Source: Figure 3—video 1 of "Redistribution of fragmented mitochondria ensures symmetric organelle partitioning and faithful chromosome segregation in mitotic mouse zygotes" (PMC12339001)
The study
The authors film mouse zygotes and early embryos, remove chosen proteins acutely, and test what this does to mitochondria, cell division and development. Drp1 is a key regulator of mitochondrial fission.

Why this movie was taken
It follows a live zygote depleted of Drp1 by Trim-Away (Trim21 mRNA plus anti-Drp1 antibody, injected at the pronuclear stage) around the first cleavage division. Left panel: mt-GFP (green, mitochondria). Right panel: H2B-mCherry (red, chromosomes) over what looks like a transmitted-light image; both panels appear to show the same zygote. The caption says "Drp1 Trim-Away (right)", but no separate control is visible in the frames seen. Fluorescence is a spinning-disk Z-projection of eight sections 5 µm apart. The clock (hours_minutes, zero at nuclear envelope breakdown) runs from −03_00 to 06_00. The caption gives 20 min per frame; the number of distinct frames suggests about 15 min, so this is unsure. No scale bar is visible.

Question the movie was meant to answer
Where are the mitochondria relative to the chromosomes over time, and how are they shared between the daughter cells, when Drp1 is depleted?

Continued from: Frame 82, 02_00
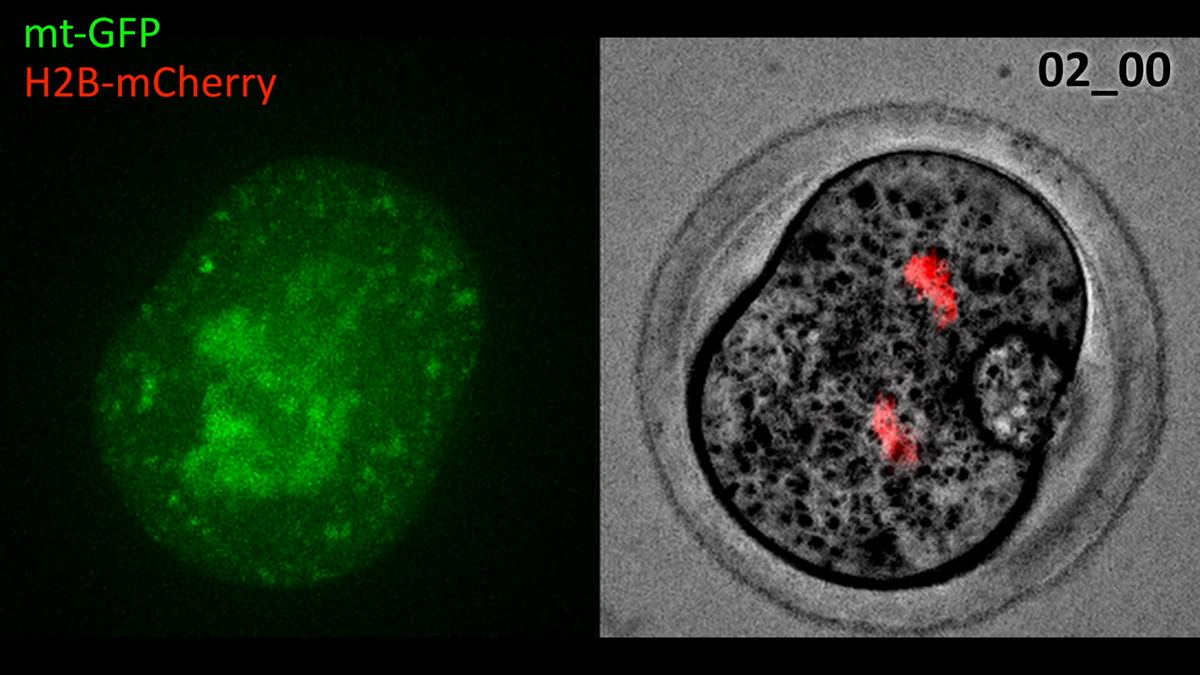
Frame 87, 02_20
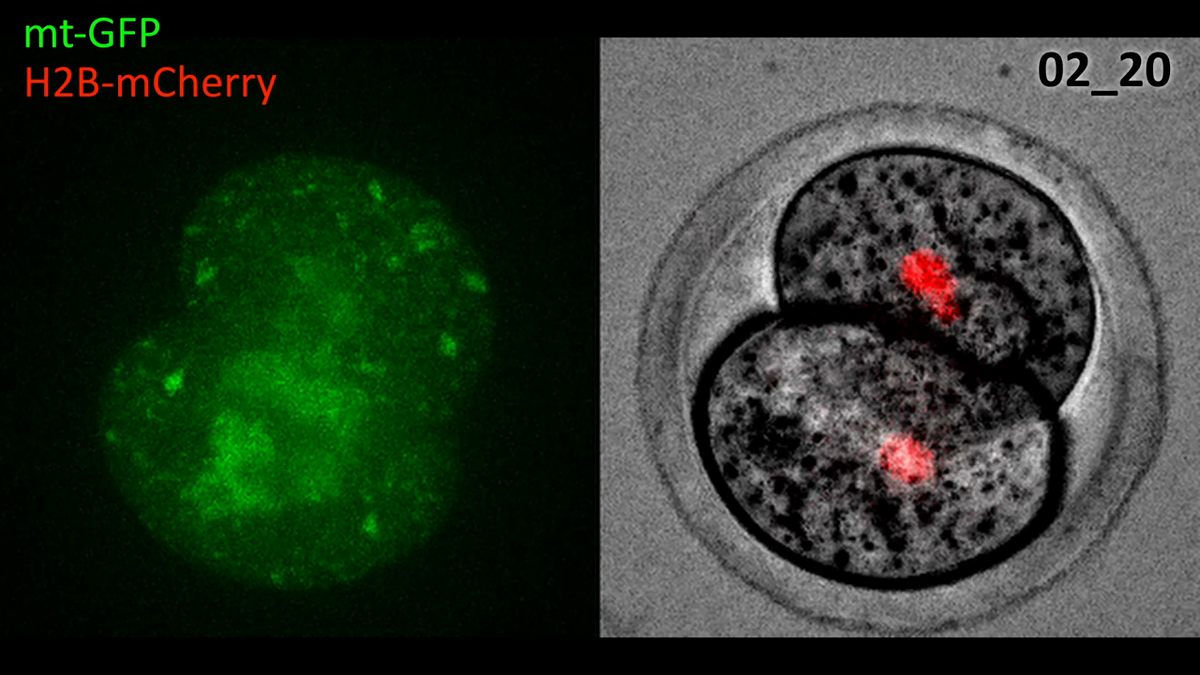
The zygote has nearly finished its first cleavage. Within 20 minutes the shallow furrow, probably driven by an actomyosin ring, has become a deep cleft, and a continuous dark boundary now separates two daughters. Abscission cannot be judged from this view. The H2B-mCherry sets have moved slightly farther apart, with no bridge visible. The set farther from the boundary has rounded up, as in telophase, while the other remains elongated.

The furrow has now divided the mitochondrial mass, and the split looks unequal. The brightest mt-GFP patches lie in the daughter with the rounded set: the part of it seen alone holds about half of the clustered signal, against a fifth in the exposed part of its sister, which has a faint haze near its chromosomes and peripheral clumps. The broad band beside the boundary, more than a quarter of the signal, lies where the tilted daughters overlap and could belong to either. Because most of the mass was on one side of the plane during anaphase, the first daughter is probably mitochondria-rich. The aggregate did not visibly block cleavage. Without Drp1, it probably could not break up and spread before the furrow closed; the control's daughters receive nearly equal signal.

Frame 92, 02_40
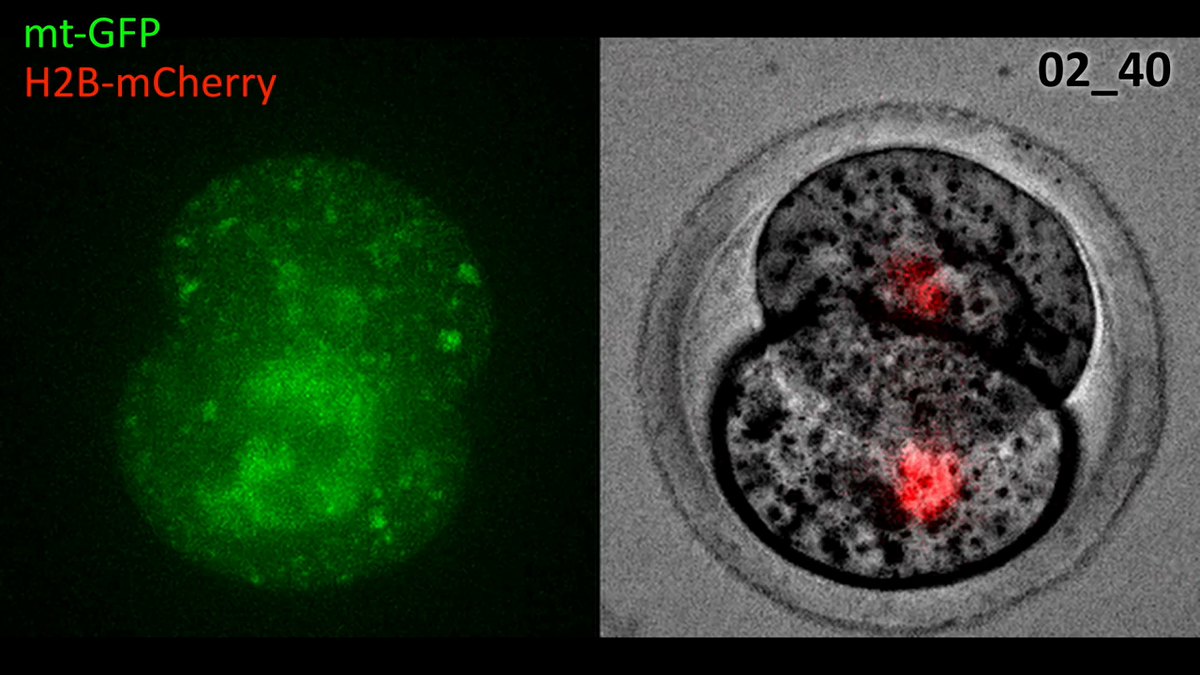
The two daughters are leaving mitosis, and their chromatin is starting to decondense. In the probably mitochondria-rich daughter, the H2B-mCherry mass has more than doubled in area from a small ball into a larger, irregular patch with small dark gaps, and it has moved farther from the cell boundary. In its sister, the compact bar has become a fainter, loosely two-lobed patch. Falling CDK1 activity is probably relaxing the chromatin while nuclear envelopes reform, although no envelope is labelled. The sister's dimming could partly reflect movement out of the imaged depth. Its two lobes might be parental sets that have not merged, but later frames must show whether two nuclei form.

The mitochondria remain aggregated after cleavage. The main mt-GFP mass opens into a C around a darker bay with the chromatin at its edge. Its lower part clearly belongs to the mitochondria-rich daughter. The arm toward the sister lies in the zone where the tilted daughters overlap, and its edge roughly follows the sister's hidden border, so part of it may be the sister's. The sister's exposed part has only faint patches near its chromatin and scattered clumps. Mitotic exit has therefore not yet dispersed the aggregate, and the cleavage boundary probably now prevents the daughters from evening out their shares.

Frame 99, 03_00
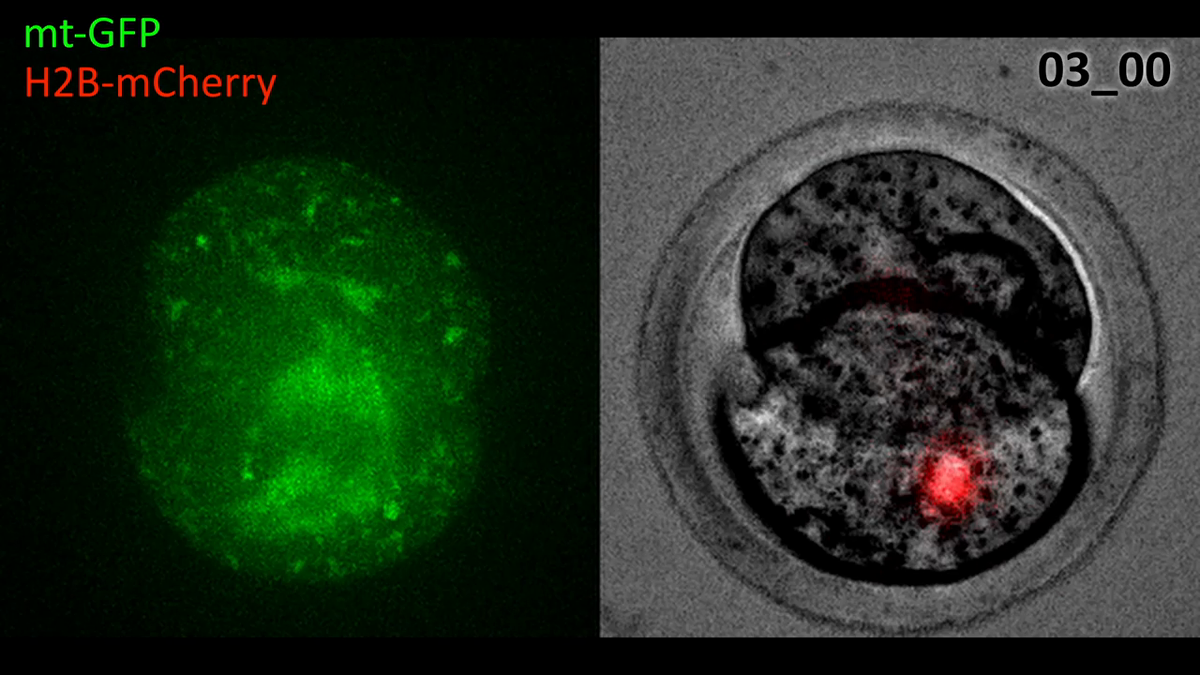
The two daughters are settling into interphase after cleavage. Their contact zone is only about 6% broader than 20 minutes ago, with notches of similar depth, so this may be slight rotation inside the zona as easily as closer pressing.

The chromatin of the mitochondria-rich daughter keeps the area it reached at 02_40, but H2B-mCherry is now more concentrated in a bright core with a diffuse surround, probably from a change in orientation. Decondensation has paused or is hidden by this view; nothing shows recompaction. The sister's signal has become very faint and lies by the boundary. The imaged stack spans only about half the depth of an embryo, so the sister's chromatin has probably turned out of it; the fading does not show chromosome loss.

The mitochondria still sit in large masses. The C has rearranged into two broad mt-GFP masses with a dimmer gap between them. One lies toward the far cortex of the mitochondria-rich daughter. The other, with nearly half of the clustered signal, lies where the daughters overlap and cannot be assigned. The sister's exposed part has clearer elongated patches near its chromatin, but little signal. The aggregate is therefore being reshaped, perhaps as interphase microtubules reorganise, without clearly dispersing.

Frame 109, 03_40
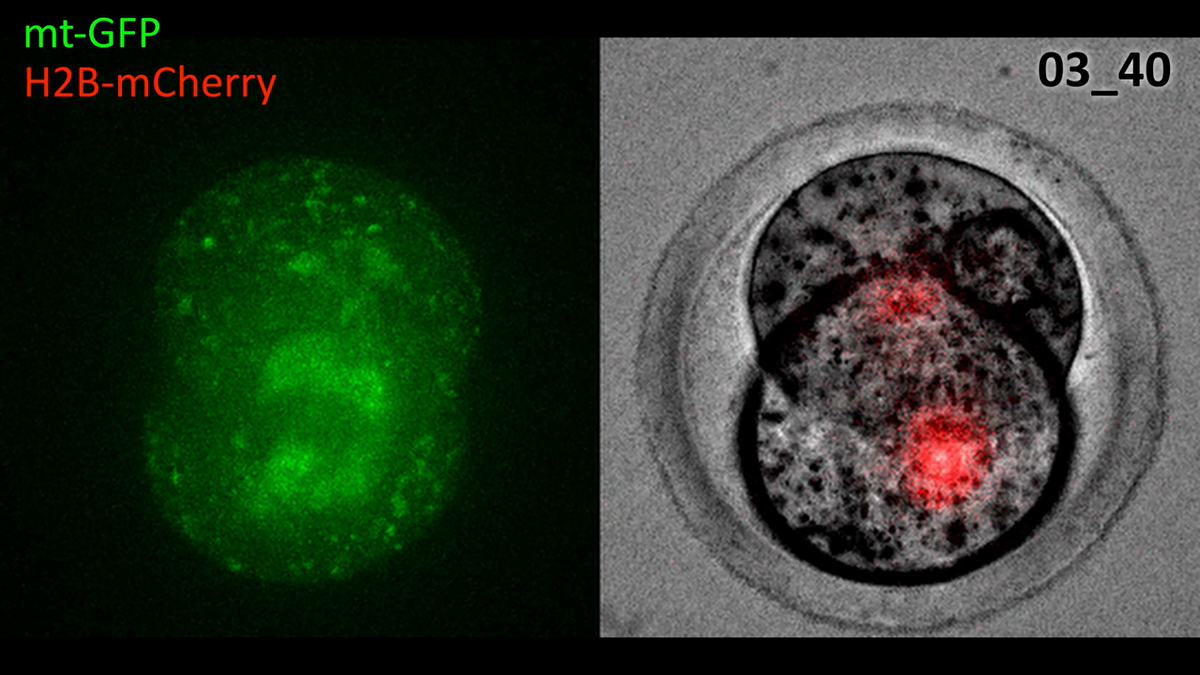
Both daughters are probably rebuilding interphase nuclei. In the mitochondria-rich daughter, H2B-mCherry has widened steadily from a small bright core into a larger, rounder, soft-edged patch of nearly twice the area. Its sister's faint chromatin signal has returned as a broader, grainy patch, so the earlier fading was not chromosome loss. Nuclear import and chromatin loosening probably drive the growth, which supports my 02_40 reading of decondensation. The rims are too blurred to tell whether each daughter has one nucleus.

The contact zone has returned to its 02_40 width, so the slight broadening at 03_00 did not last.

The large mt-GFP masses have contracted slightly into two compact patches on either side of the centre of the mitochondria-rich daughter, the lower one still overlying much of its nucleus, while the sister's exposed part keeps only small clumps. No dispersal is seen, consistent with missing fission. The sister's chromatin and the mass nearest it both lie where the tilted daughters overlap, so that mass could belong partly or wholly to the sister.

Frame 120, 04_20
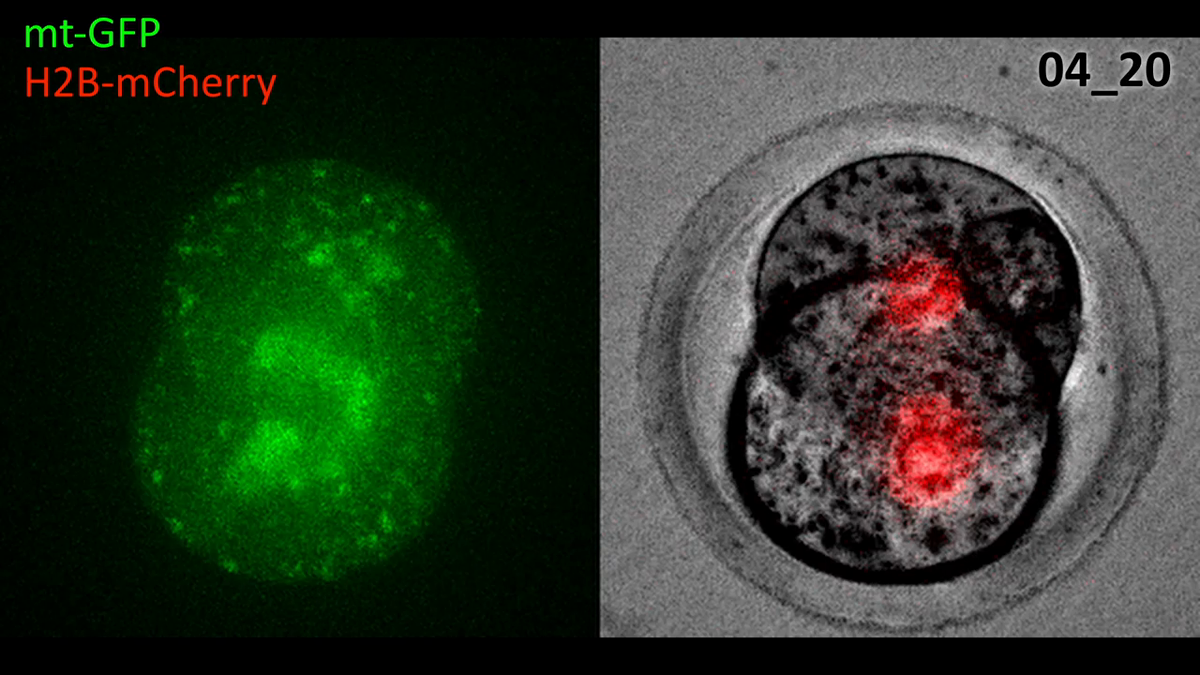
Both daughters are continuing to build interphase nuclei, and the sister is catching up. Its H2B-mCherry patch has brightened and widened over 40 minutes into a rounded, grainy area, probably as chromatin loosens, histone is imported and the nucleus turns into the imaged depth. In the mitochondria-rich daughter, the nuclear signal has lengthened toward the sister, with a bright round core at one end and a dimmer lobe at the other. This could be one nucleus with uneven chromatin, or two overlapping nuclei from parental genomes packaged separately; the blurred rim cannot decide.

The mt-GFP aggregate is still reshaping rather than dispersing. The mass between the two nuclei now runs into an arm down one side, and the other patch has drawn into a compact block beside the larger nucleus. Mitochondria still overlie most of this nucleus, but the covered share has begun to fall, from about nine tenths to eight tenths, perhaps because its growth pushes them aside. The sister's clumps are clearer beside its chromatin but remain small, so the split still looks unequal, with ownership of the middle mass uncertain.

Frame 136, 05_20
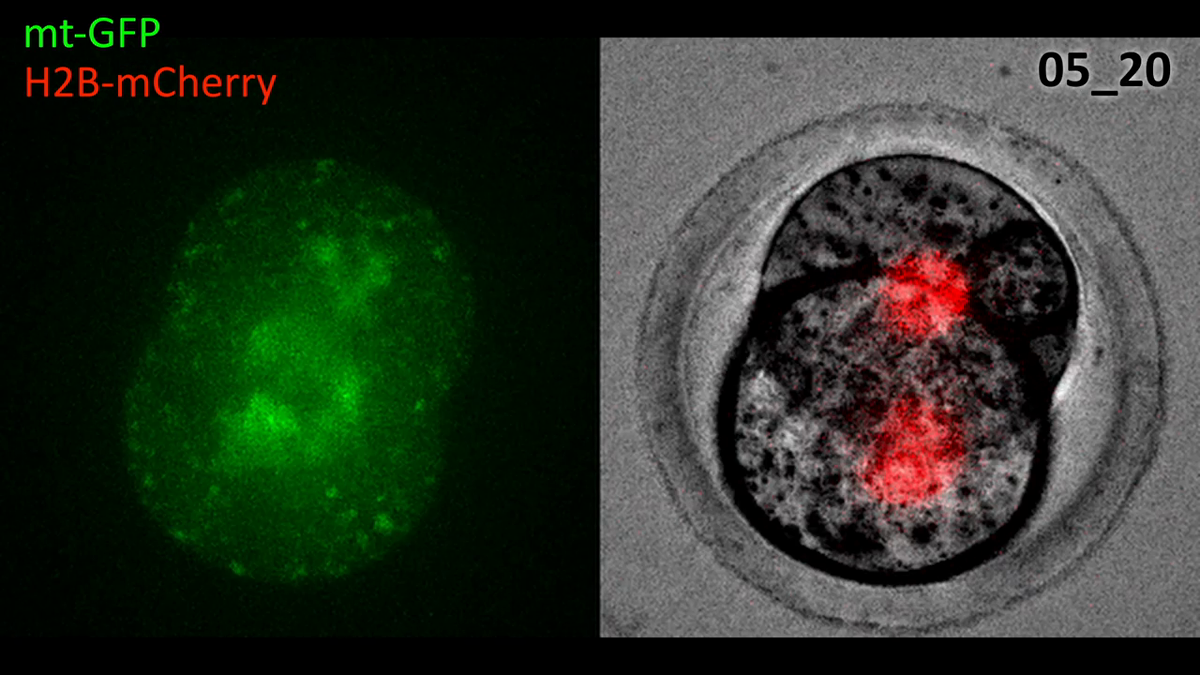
Both daughters are in early interphase, and their nuclei are still remodelling. The sister's H2B-mCherry patch has filled out steadily into a brighter, fuller, rounded mass, probably from chromatin loosening, histone import and some turning into the imaged depth. In the mitochondria-rich daughter, the bright core blurred into a more even signal by 04_40 and has returned as a round lobe with a dimmer lobe toward the sister. The returning two-part shape makes separately packaged parental genomes more plausible, but one unevenly focused nucleus remains possible without a visible envelope between the lobes.

The mitochondria are regrouping without spreading evenly, and they are withdrawing from over the larger nucleus, with strong signal now covering about two thirds of it. The mt-GFP arm between the nuclei has broken into a dim patch and a small bright focus, while the block beside the larger nucleus remains the strongest aggregate. The sister's clumps have drawn together into a branched cluster, so local clustering occurs there too. Dimmer signal across the whole embryo, probably bleaching or focus, makes the loss of cortical puncta unreliable. The split still looks unequal more than three hours after cleavage began, but much of the central mass lies where the daughters overlap.

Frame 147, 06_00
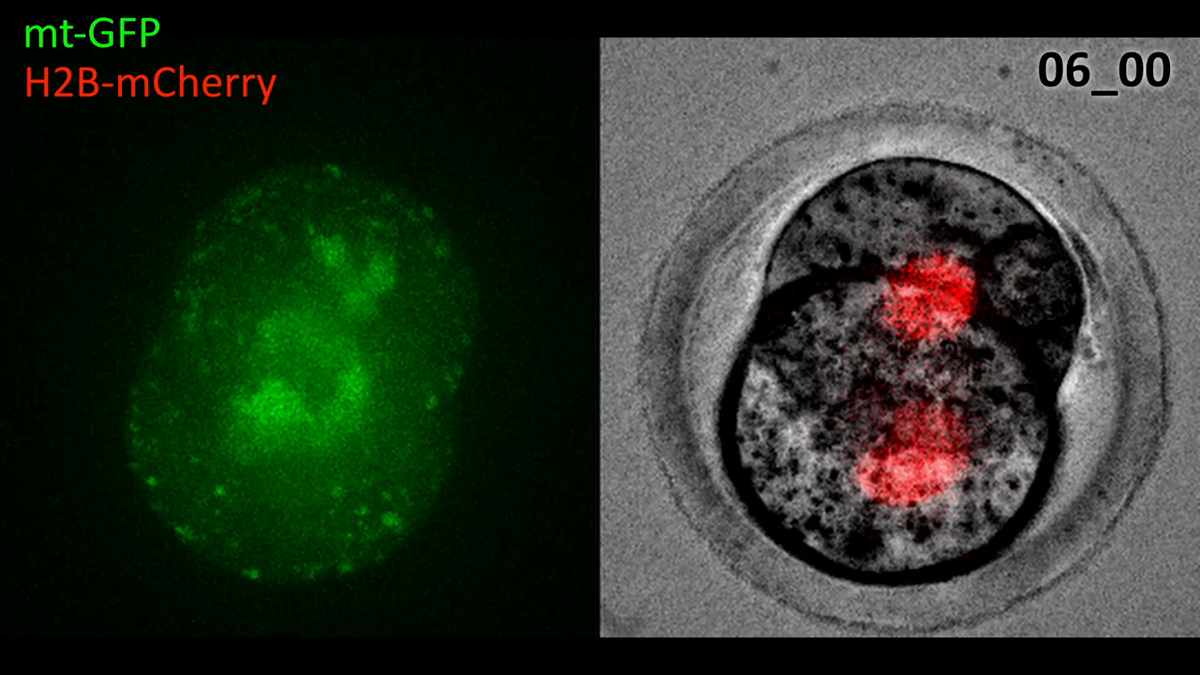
The first division has left a two-cell embryo in early interphase, with neither nucleus condensing. In the mitochondria-rich daughter, H2B-mCherry widened into a blurred two-part mass by 05_40 and now shows a bright oval lobe with a clearer step to a dimmer lobe toward the sister and a notch between them. This signal covers about 1.3 times the area of the sister's nucleus, whereas the control's two daughter nuclei match closely. Both features favour separately packaged parental genomes, but one tilted nucleus remains possible. The sister's nucleus has a crisper outline but a similar size, so its growth has probably slowed.

The mitochondria have rejoined rather than dispersed. The mt-GFP block, bright focus and dim patch form a C around a darker bay between the nuclei, so the break I described at 05_20 was temporary or focal. Strong signal now covers only about half of the larger nucleus. The sister's branched cluster is slightly more compact, and clumps persist near the cortex of both daughters, so their earlier apparent loss was not real. Aggregates thus persisted through division and an apparently unequal split followed. However, almost the whole C now lies where the tilted daughters overlap, so the final shares cannot be read from this view.

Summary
A mouse zygote must unite two parental genomes and divide a fixed stock of mitochondria between two cells. Without Drp1, mitochondria should fail to fragment. From −03_00, this zygote's mt-GFP-labelled mitochondria already formed lopsided clusters around two separate pronuclei, with smaller clumps out to the cortex; the study's control zygote has smooth perinuclear rims and almost no cortical clumps. The clusters held their places while cytoplasmic granules moved, and their dense cores grew by about 30% by −01_00, so mitochondria were probably joining or tethered.

By 00_00 the chromatin was condensing, with the larger pronucleus ahead. The pronuclei were gone by 00_20, yet the aggregates survived and drew together around the chromosomes. The parental sets joined into one band by 01_00 and a metaphase-like plate by 01_40, beside a C-shaped mitochondrial mass. Anaphase and furrowing were under way by 02_00, without a visible bridge, and a boundary separated two daughters by 02_20, at most about 20 minutes behind the control. The daughters then rebuilt interphase nuclei. Their mitochondria kept reshaping but remained clustered through 06_00, so neither mitosis nor its exit dispersed them.

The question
The movie answers this partly. Mitochondrial position is clear: the main aggregates flanked the pronuclei (−03_00, 00_00), surrounded the chromosomes (00_20 to 00_40), bulked up mainly on one side of the plate (about 70% of the clustered signal, 01_40), and lay near or between the daughter nuclei (03_00, 06_00). Sharing is probably unequal. The best evidence is anaphase (02_00), before the daughters overlap: about three quarters of the clustered signal lies in one half of the cell, against nearly equal halves in the control. After cleavage, the exposed part of one daughter holds two to three times as much as its sister's (02_20 to 03_20), but a quarter to nearly half of the signal lies where the tilted daughters overlap and could belong to either. The stack also spans only about half the embryo's depth, and projected brightness is not a mass measurement. One depleted embryo compared with one control supports, but cannot prove, that Drp1 loss caused the clustering and imbalance.

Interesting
1. At 06_00 the mitochondria-rich daughter's nucleus has a bright lobe, a dimmer one and about 1.3 times the area of its sister's, while the control's daughter nuclei match. The parental genomes may have been packaged separately, perhaps because mitochondria hindered their union, although they shared a band at 01_00. In another Drp1-depleted zygote of the study, the two sets never joined and each daughter built two clearly separate nuclei. Low to moderate confidence: one tilted nucleus remains possible. Lamin labelling, parental-genome marking and finer z-sections, with controls and Drp1 rescue, would test this.

2. The larger, probably paternal pronucleus condensed first (00_00). Its chromatin may respond earlier to mitotic kinases. The control also has one pronucleus ahead at this time, so Drp1 loss is not needed to explain it; the cause and parental identity are uncertain. Track condensin and phosphorylated histone H3 in parent-marked control and depleted zygotes.

3. Bright cortical clumps persisted beside central aggregates throughout, and almost none appear in the control. Peripheral mitochondria therefore probably clump too, but stay apart from the central mass because they are held by the cortex or lack transport. Their presence is fairly certain, the reason for their separation is a guess. Photoactivating central or cortical mitochondria would reveal exchange, and disrupting actin or microtubules separately would test anchoring.

